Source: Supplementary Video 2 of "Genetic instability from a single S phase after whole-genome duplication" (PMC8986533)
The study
The authors make human cells tetraploid (doubled chromosome set) by mitotic slippage, cytokinesis failure or endoreplication, and ask what happens during the first interphase afterwards, compared with diploid cells.

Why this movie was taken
It follows a DNA repair marker over time in a living tetraploid RPE-1 cell (non-cancer human line); Video 1 is the diploid counterpart. The cell stably expresses H2B (blue), which marks DNA, and a 53BP1 reporter (red); 53BP1 is a double-strand break repair factor that can gather in foci. Colours are as displayed: the video legend calls the reporters RFP-H2B and GFP-53BP1, but the main text swaps the tags. How this cell was made tetraploid is not stated for the movie. One panel, no printed clock. Images every 15 min, 65 frames, so about 16 h if each frame is one time point. Spinning disc, 40x; the methods describe maximum projections of deconvolved stacks with 0.5 µm z-steps. Scale bar 5 µm.

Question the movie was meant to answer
Does the 53BP1 signal in a tetraploid nucleus change over time, and if so when and how?

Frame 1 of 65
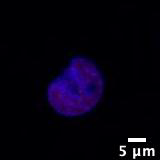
This RPE-1 cell appears to be in interphase with a single nucleus and no obvious cluster of DNA breaks. H2B, a core histone, fills one decondensed nucleus of about 15 by 18 µm, with no condensed chromosomes. The two H2B-poor areas inside are probably nucleoli, and the notch on one side gives the nucleus a kidney-like shape. The movie follows a tetraploid cell, but this frame cannot show whether the chromosome set has already doubled or is about to, nor by which route.

53BP1 normally roams the nucleoplasm. When a double-strand break forms, ATM signalling and histone modifications around the break recruit it, and enough molecules gather to make a focus, where it shields DNA ends and favours end joining. Here 53BP1 is dim and spread through the nucleus, with a few slightly richer, blurred patches but no compact bright foci; compression makes such faint patches hard to interpret.

The experiment asks whether this cell accumulates damage during its first tetraploid interphase. Copying twice the DNA demands more replication factors, so damage might appear in S phase if supply falls short. H2B alone does not reveal the cell cycle stage, so timing must be judged from what follows.

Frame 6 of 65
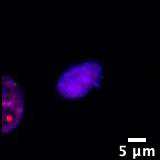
This cell entered mitosis and left it with its chromosomes apparently unsegregated, so it was probably in late G2 at the start and its tetraploid G1 begins about here. The nucleus folded inward, then chromosomes condensed into tangled threads by about 45 min and packed into a compact mass by 60 min. At 75 min a single, smoother nucleus is decondensing, with no sister chromatin visible. It retains more than 80% of the pre-mitotic H2B signal, whereas each daughter in the diploid movie keeps about half, which argues strongly against this being one of two daughters.

This fits mitotic slippage. The exit, within roughly 30 min of visible condensation, is no faster than in the diploid cell, whose daughters are apart about 30 min after its chromosomes condense. It therefore shows only that this cell was not held in a long checkpoint arrest; the checkpoint may have been overridden or satisfied. Fifteen-minute sampling could miss a failed anaphase, and sister masses overlapping in projection remain possible.

53BP1 was undetectable on condensed chromosomes; in other cells, mitotic kinases block its recruitment to breaks (PMC5751214). Its diffuse return probably reflects envelope reassembly and nuclear import, since no focus is evident. The small chromatin projection may be an incompletely gathered chromosome. The neighbouring interphase nucleus carries a large 53BP1 focus, but is not clearly related.

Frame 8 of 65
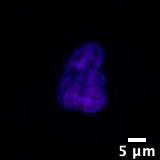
The cell is rebuilding an interphase nucleus around its undivided chromosome set, so early tetraploid G1 is under way. Over 30 min the nucleus lengthens from about 15 to 21 µm and its projected area roughly doubles. H2B signal dims as it spreads, as expected when the same chromatin decondenses into a larger space. Nuclear import through the reformed envelope probably drives the swelling, and the cell flattening again after mitosis would widen the nucleus further.

The chromatin has still not separated into two nuclei, which strengthens the case for slippage. The outline is lobed, broad at one end and indented along one side, probably because the envelope closed around chromosomes that no anaphase had gathered into compact masses. H2B-poor zones reappear inside, possibly reforming nucleoli.

53BP1 remains weak and diffuse, without a distinct focus. Mitotic exit has therefore left no obvious large cluster of breaks so far, though small foci could escape detection at this dim signal.

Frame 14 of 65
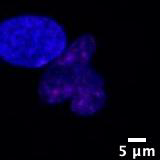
The tetraploid cell is moving through what is probably G1, and its 53BP1 is becoming less evenly spread. About 2 h after mitotic exit, a few small, dim spots stand out in different lobes. One, in a lobe at the broad end, can be followed for about 30 min, which argues against pure flicker. In other cells, 53BP1 forms G1 bodies around under-replicated DNA inherited through mitosis (PMC5751214), so these spots may mark a few such lesions, or breaks made during slippage. The diploid daughter in Video 1 also gains one focus 1½ to 2 h after its division, so a spot at this stage is not peculiar to tetraploidy. Replication in this cycle seems an unlikely source this early. Some spots coincide with H2B-rich regions, so thicker or folded chromatin in projection could also contribute.

The nucleus widens from about 15 to 19 µm and a deep cleft divides its broad end, probably as cytoskeletal forces act on an irregularly assembled envelope. A neighbouring cell's smooth, oval nucleus arrives within 30 min and may press on it, but the lobing preceded that contact. This neighbour shows no clear 53BP1 foci, though its ploidy and cycle stage are unknown.

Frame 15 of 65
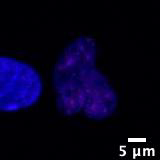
The tetraploid nucleus remains in what is probably G1, about 2¼ h after mitotic exit, without a clear rise in DNA damage signalling. 53BP1 is still weak. Two slightly richer patches in the narrow lobe keep their relative positions over these 15 min, and one in a broad-end lobe probably persists but looks fainter. This fits a few long-lived lesions or G1 bodies, though locally thicker chromatin remains possible. Additional faint specks in the broad end are too close to the background variation to count as new foci.

The neighbouring nucleus has moved several micrometres away, probably as its cell migrates, yet the tetraploid nucleus stays lobed and its cleft persists. This weakens my suggestion that contact was shaping it and favours an irregularly assembled envelope. The lobes have shifted relative to each other and the cleft is narrower, so the nucleus remains deformable, perhaps under its own cytoskeleton's forces.

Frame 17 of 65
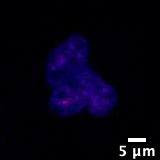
The tetraploid cell now concentrates 53BP1 at one site more convincingly, while the rest of its nucleus shows no general rise in damage signalling. In one lobe beside the cleft, a faint patch becomes a compact spot within 15 min and is the most distinct focus in the nucleus by about 2¾ h after mitotic exit. It keeps roughly the same place within its lobe, so 53BP1 is probably accumulating at one lesion. The fading I noted there was therefore likely fluctuation. The surrounding H2B is not comparably enriched, which makes thicker chromatin a weaker explanation for this spot, although compression blurs its true shape.

The two narrow-lobe patches remain but look weaker. One growing focus fits a G1 body or a break left by the abnormal mitosis better than widespread replication damage, but S-phase entry cannot be read from these markers.

The neighbour has migrated out of view, yet the nucleus remains lobed and cleft, further supporting an intrinsic cause.

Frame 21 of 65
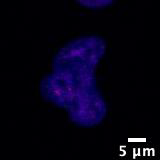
The tetraploid cell keeps 53BP1 at the same site for another hour and probably adds a second, weaker one, so its damage response remains local about 3¾ h after mitotic exit. The main focus blurs, sharpens and then broadens, but it stays beside the same H2B-poor zone, probably a nucleolus, while the whole lobe shifts. Such persistence suggests an unresolved lesion or a G1 body rather than a quickly repaired break. The changes in sharpness may be movement in depth or turnover of 53BP1, so I would not read them as growth.

The second spot becomes distinct at about 3½ h, some 3 µm from the first, and is still there 15 min later. It could be a new lesion, or an older one that only now gathers enough 53BP1 to detect. The narrow-lobe patches now largely follow bright H2B, favouring thicker or folded chromatin there.

The cleft opens into a shallow notch as the lobes slide, confirming a deformable nucleus. Two spots do not indicate replication stress, and S-phase entry remains unknown.

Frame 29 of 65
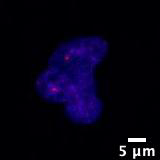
The tetraploid cell is strengthening its 53BP1 response at the existing lesion and opening a second site, so damage signalling is rising but remains confined to a few places. The focus beside the probable nucleolus dims for about 45 min, then becomes compact and brighter by about 5¾ h after mitotic exit. This sustained gain suggests that 53BP1 is accumulating at an unresolved lesion.

In the narrow lobe, a new focus appears at about 5 h and is brightest at the latest time. It lies away from the densest H2B, so thicker chromatin explains it poorly. The second spot I described near the main focus does not persist, so it was probably transient or fluctuation.

G1 bodies usually form earlier, so this late focus makes new damage more plausible, perhaps from early replication, although S-phase entry is unmarked. A neighbour's nucleus overlapped the narrow lobe about an hour beforehand; mechanical stress is possible but unproven. The total nuclear extent shows no clear growth.

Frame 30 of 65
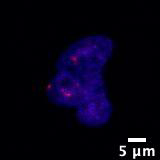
The tetraploid cell now gathers 53BP1 at more sites, about 6 h after mitotic exit, with most of the gain in the lobe beside the cleft. There, the long-lived focus is no longer a single compact spot: it becomes an elongated signal with a second peak about 2 µm away, along the H2B-poor zone that is probably a nucleolus. One lesion may have spread or moved apart, or a neighbouring one may have recruited 53BP1.

At the lobe's outer rim, a barely visible patch brightens into a distinct focus, having kept its position relative to the main one. H2B is very weak there, so the focus could lie in thin peripheral chromatin or a small bleb. A fainter patch across the H2B-poor zone also persists.

The narrow-lobe focus remains but is broader. Several sites strengthening together fit new damage, perhaps from early replication, better than inherited G1 bodies alone. A single interval cannot establish that, and the unchanged nuclear size gives no sign of S-phase entry.

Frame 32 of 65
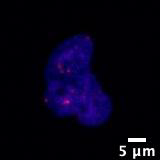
The tetraploid cell keeps several 53BP1 sites active at about 6½ h after mitotic exit, spreading the response further through the narrow lobe rather than intensifying it everywhere. The narrow-lobe focus dims and stretches over the first 15 min. By the next time point it is a weak, elongated signal, with a separate compact spot nearly 3 µm away beside an H2B-poor zone. This could be a new lesion, or one brought into view as the lobe turns.

The main focus stays bright and becomes compact again, while its second peak fades, so my suggestion of a spreading or neighbouring lesion there now looks weaker. The rim focus dims but travels with its lobe, which supports a nuclear site or attached bleb over debris. The patch across the probable nucleolus persists with fluctuating brightness. A faint speck at the narrow lobe's tip needs confirmation.

Multiple sites, gaining and losing 53BP1 independently, remain compatible with early replication damage, but S-phase entry is still unmarked. The lobes continue to shift without clear nuclear growth.

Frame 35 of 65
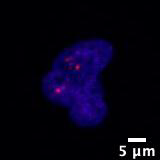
The tetraploid cell is now concentrating 53BP1 at a few persistent sites rather than adding more, about 7¼ h after mitotic exit. The long-lived focus broadens and breaks into weaker peaks, then within 15 min is compact again and brighter than before. Such swings could reflect 53BP1 turnover, lesions clustering and separating, or movement in depth, but repeated return to the same place beside the probable nucleolus argues that the damage there remains unresolved.

In the narrow lobe, the newer spot drops out at one time point, then returns and becomes the second-brightest focus. The elongated signal about 3 µm away persists, so these are probably two separate lesions. The rim focus and tip speck fade away, suggesting repair, loss of 53BP1 or movement out of view.

With fewer but stronger sites, replication damage remains possible, though this interval does not strengthen the case for it. The nucleus is now slightly larger than it was at 2 to 4 h, about 350 against 320 µm² in projection, but ordinary interphase growth could explain that, so S-phase entry is still unmarked.

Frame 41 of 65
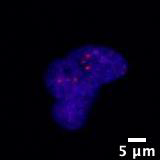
The tetraploid cell is spreading 53BP1 over more sites, each fairly weak, rather than concentrating it further, about 8¾ h after mitotic exit. Along the H2B-poor zone in the narrow lobe, probably a nucleolus, the newer focus peaks after about 30 min and then weakens but persists. The elongated signal about 3 µm away resolves over the last 30 min into a compact focus, with a fainter one between them. Faint specks also recur at this lobe's tip, so my reading that the site there had gone was probably premature.

The long-lived focus stays strong until the last 15 min, then dims sharply. Repair may be releasing 53BP1, but the nucleus is also bending and turning, by about 25° over the last 30 min, so movement in depth is equally possible. Specks first seen about 30 min earlier some 4 µm away now form a weak spot, perhaps another lesion.

This gradual gain in sites favours continuing damage, possibly from replication, over inherited G1 bodies alone. The nucleus has grown by about a tenth since early G1 and its H2B signal has risen by about a third, as replication would allow, but general growth and reporter build-up could do the same. Without an S-phase marker, replication remains a guess.

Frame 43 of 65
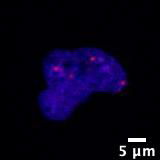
The tetraploid cell is redistributing 53BP1 among existing sites, strengthening some and releasing others, about 9¼ h after mitotic exit. In the lobe beside the probable nucleolus, the site I take to be the long-lived focus recovers within 15 min, then becomes the brightest and broadest in the nucleus. Repair therefore looks a poor explanation for its earlier dimming; movement in depth or 53BP1 turnover fits better. Its partner about 4 µm away brightens, then weakens but persists, supporting a second lesion.

Of the paired foci in the narrow lobe, the one nearer the nuclear centre fades almost completely over 30 min, while the outer one stays compact. Repair may have finished there, or the site may have left view as the lobes bend. At the tip, recurring faint specks consolidate into a clear focus, which makes real peripheral damage more convincing. The whole nucleus turns by another 25° or so, probably driven by the cytoskeleton, and the foci travel with it, as sites fixed in chromatin should.

About four distinct sites remain, so the response is stronger locally but not more numerous. Ongoing damage, perhaps from replication, remains plausible; S phase is still unmarked.

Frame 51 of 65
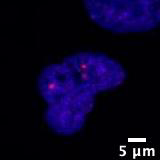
The tetraploid cell keeps 53BP1 on the same few sites without adding lasting ones, about 11¼ h after mitotic exit. Beside the probable nucleolus, the long-lived focus briefly resolves into two peaks roughly 1.5 µm apart while its partner brightens. Within 30 min, one compact spot remains and the partner has faded; by the end the partner is not distinguishable. Other work shows that 53BP1 foci can fuse and split like liquid droplets, so damaged sites may be clustering here, although one peak could simply have lost 53BP1 or moved in depth.

In the narrow lobe, the inner focus returns strongly by about 10¼ h, then weakens as the outer one sharpens again. My suggestion that repair had finished there is therefore probably wrong. The tip focus brightens at about 10¾ h, when around five sites are visible at once, and ends barely detectable.

About three clear foci persist, so damage looks unresolved rather than escalating. The nucleus has grown to about 380 µm² in projection, roughly a fifth above early G1, and H2B signal has risen by more than half. Both are compatible with replication, but cell growth and reporter build-up could explain them, so S phase is still unmarked. A newly arrived neighbour shows only faint specks; its ploidy is unknown.

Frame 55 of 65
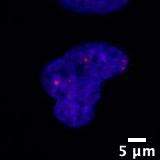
The tetraploid cell briefly engages 53BP1 at about five sites, then lets most of them weaken, so by about 12¼ h after mitotic exit its damage response is still fluctuating rather than steadily rising. The long-lived focus beside the probable nucleolus stays brightest throughout. Its partner returns within 15 min in much the same place, nearly 4 µm away, then fades to a small speck. That return makes my suggestion of clustering into one focus less likely; the partner site probably lost 53BP1 or left view.

In the narrow lobe, both paired foci sharpen, then dim together over the next 45 min, leaving mainly the outer one. Meanwhile the tip gathers a bright focus for two time points, which then gives way to two weaker spots about 2 µm apart, so the nuclear edge may hold two lesions.

Recurrence at known places suggests persistent damage with changing 53BP1 occupancy, although movement in depth could contribute. The nucleus holds the larger size it has reached, and S phase remains unmarked.

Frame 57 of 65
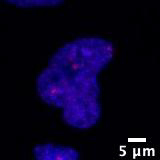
The tetraploid cell shifts 53BP1 between known sites without raising its overall response, about 12¾ h after mitotic exit. In the narrow lobe, the inner focus beside the probable nucleolus reappears within 15 min, about 2 µm from the outer one. By the next time point it is the stronger of the two, while the outer one fades to a diffuse patch. Because both are visible together midway, these are probably two lesions with changing occupancy rather than one moving focus, though tilting of the lobe could contribute.

The long-lived focus persists but broadens and loses its sharp peak, and its partner blurs into the background. The paired tip spots also weaken, leaving one faint site.

The nucleus bends at its lobes and turns back by about 25°, undoing part of its earlier rotation, while its size holds near 390 µm²; S phase remains unmarked. A neighbour now entering the field carries a distinct 53BP1 focus, as does the diploid daughter in Video 1, so a single focus should not be treated as specific to tetraploidy.

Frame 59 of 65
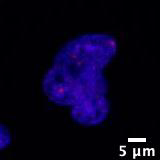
The tetraploid cell again moves 53BP1 between known sites without adding lasting ones, so about 13¼ h after mitotic exit its damage response looks persistent rather than escalating. The long-lived focus regains a sharp, bright peak within 15 min, then dims but stays compact, so its earlier broadening did not mean that repair was finishing.

At the narrow lobe's tip, 53BP1 gathers steadily over 30 min, from a faint site to a compact spot and then a broader focus that rivals the long-lived one. Its repeated return at the nuclear edge supports an unresolved lesion there. Meanwhile the inner focus weakens within 15 min, leaving it and the outer one as faint specks about 2.5 µm apart, probably through loss of 53BP1 or movement in depth.

The lower lobe becomes more pinched and uneven, probably under cytoskeletal forces, and no new focus forms there. The nucleus is now nearly a quarter larger in projection than in early G1, which cell growth alone could explain, so S phase remains unmarked.

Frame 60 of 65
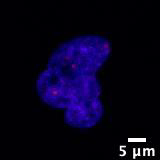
The tetraploid cell gathers 53BP1 again at the inner narrow-lobe site, so about 13½ h after mitotic exit it still has damage signalling at familiar places rather than at new ones. The faint speck beside the probable nucleolus becomes a compact focus within 15 min, while the outer one, about 3 µm away, stays dim and diffuse. The nucleus neither turns nor bends noticeably and these sites keep their spacing, so renewed 53BP1 accumulation explains the brightening better than tilting does. I probably gave movement in depth too much weight before, since a maximum projection should retain foci unless they leave the imaged stack. Migration of the cell cannot be judged, because the view appears to be re-centred on it.

The long-lived focus persists, and a faint speck where its partner used to lie may be that site returning. The tip focus holds its place but is weaker. S phase remains unmarked, and unresolved lesions remain the simplest reading.

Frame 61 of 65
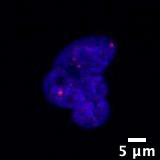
The tetraploid cell is concentrating 53BP1 again at its longest-lived lesion, so about 13¾ h after mitotic exit the damage there still looks unresolved. Within 15 min that focus, beside the probable nucleolus, goes from a soft patch to a compact spot that is clearly the brightest in the nucleus. A small speck about 3.5 µm away, near where its partner has appeared before, persists from the last time point and slightly supports that site returning.

In the narrow lobe, the outer site tightens from a diffuse patch into a small spot while the inner one shrinks but remains, so both lesions are again visible together, just over 2 µm apart. The tip focus also becomes more compact. Several sites sharpening at once could partly reflect image quality, so I would not read it as a nucleus-wide rise in damage, and the diffuse 53BP1 around them hardly changes.

The foci keep their places within the nucleus, no distinct new site forms, and S phase remains unmarked.

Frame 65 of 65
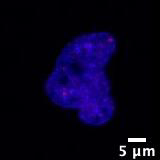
The tetraploid cell ends the movie in interphase with 53BP1 released from most of its sites, about 14¾ h after mitotic exit. The narrow-lobe pair fades first, within 15 min, leaving faint traces that are gone by the last two time points. The long-lived focus drops sharply between 15 and 30 min and stays weak, and its partner's speck is no longer distinguishable. The tip site almost disappears, recovers within 15 min and, despite another dip, ends as the strongest site left.

This could be repair, but earlier foci have returned after similar losses, and the movie stops too soon to tell. Bleaching is a poor explanation, because diffuse nuclear 53BP1 holds steady while the foci weaken.

Over the whole movie, 53BP1 goes from nearly diffuse in early G1 to several recurring foci from about 5–6 h, most numerous at about 9–12 h, without a steady climb afterwards. From early G1 to the end, the nucleus grows by about a quarter in projection and its H2B signal rises by about three quarters. Together with the delay, this is compatible with damage arising as the cell replicates, but growth and reporter build-up alone could raise both, S phase was never marked, and one cell cannot establish the cause.

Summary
53BP1 gathers where chromatin signals a double-strand break, so foci in this nucleus report sites that are probably damaged. This RPE-1 cell condenses its chromosomes by about 45 min and leaves mitosis by 75 min with one undivided nucleus that keeps more than 80% of its H2B signal, where each diploid daughter in Video 1 keeps about half. That fits mitotic slippage, although a failed anaphase between images is possible. The nucleus swells and becomes lobed over the next 30 min, while 53BP1 stays diffuse.

A focus becomes distinct beside a probable nucleolus about 2¾ h after mitotic exit (4 h into the movie), with a faint forerunner in that lobe from about 1½–2 h. More sites engage from about 5 to 6 h after exit (6¼ to 7¼ h). Until about 13¾ h usually two to five are visible, most at about 9–12 h, brightening and fading largely independently and often returning to the same places. In the last hour most fade, leaving weak signal at the long-lived and tip sites. That could be repair or another fluctuation; steady diffuse 53BP1 argues against bleaching. The cell does not enter another mitosis.

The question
The movie answers this partly. 53BP1 does change: it is diffuse in early interphase (frames 6–8), forms one clear focus by frame 17, and occupies several sites from frames 29–30. It averages about three sites in frames 30–41 and four in frames 42–53, then declines and weakens by frame 65. The first tetraploid interphase therefore acquires recurrent local foci hours after mitosis, rather than showing them at its start.

The diploid daughter in Video 1 also gains a focus, 1½–2 h after its division, but only one, which stays until that movie ends about 8 h after division. A single early focus is therefore not specific to tetraploidy and may be a G1 body, which in other cells forms after mitosis and is restricted to G1 (PMC5751214). The several later, fluctuating sites are what sets this cell apart.

The delay is compatible with replication-linked damage. From early G1 to the end, projected nuclear area grows by about a quarter and H2B signal by about three quarters, much of it after the sites multiply. That would fit S phase, but cell growth and reporter build-up could do the same, and no S-phase marker is present. Foci also do not count breaks directly, and one cell of each ploidy cannot show that tetraploidy is responsible.

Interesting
Some 53BP1 sites fade and return at nearly the same place, notably beside a probable nucleolus for about 12 h. This could mean lesions that resist repair, perhaps in hard-to-replicate DNA. I am fairly confident of the recurrence, but not of the cause. Faster 3D imaging with nucleolar and PCNA markers, then γH2AX and rDNA FISH, would test it.

The lobe on the other side of the cleft never gains a lasting focus. Damage may depend on which chromosomes or replication domains each lobe holds, or this may be chance with so few foci. Confidence is low; mapping foci per lobe, normalised to DNA, in many cells would test it.

The nucleus stays lobed from mitotic exit to the end, and a focus recurs at one tip. Envelope weakness might expose DNA there, but no rupture is visible. I am confident of the lobing, not of the link. A nuclear-import reporter, cGAS and lamin imaging would test it.

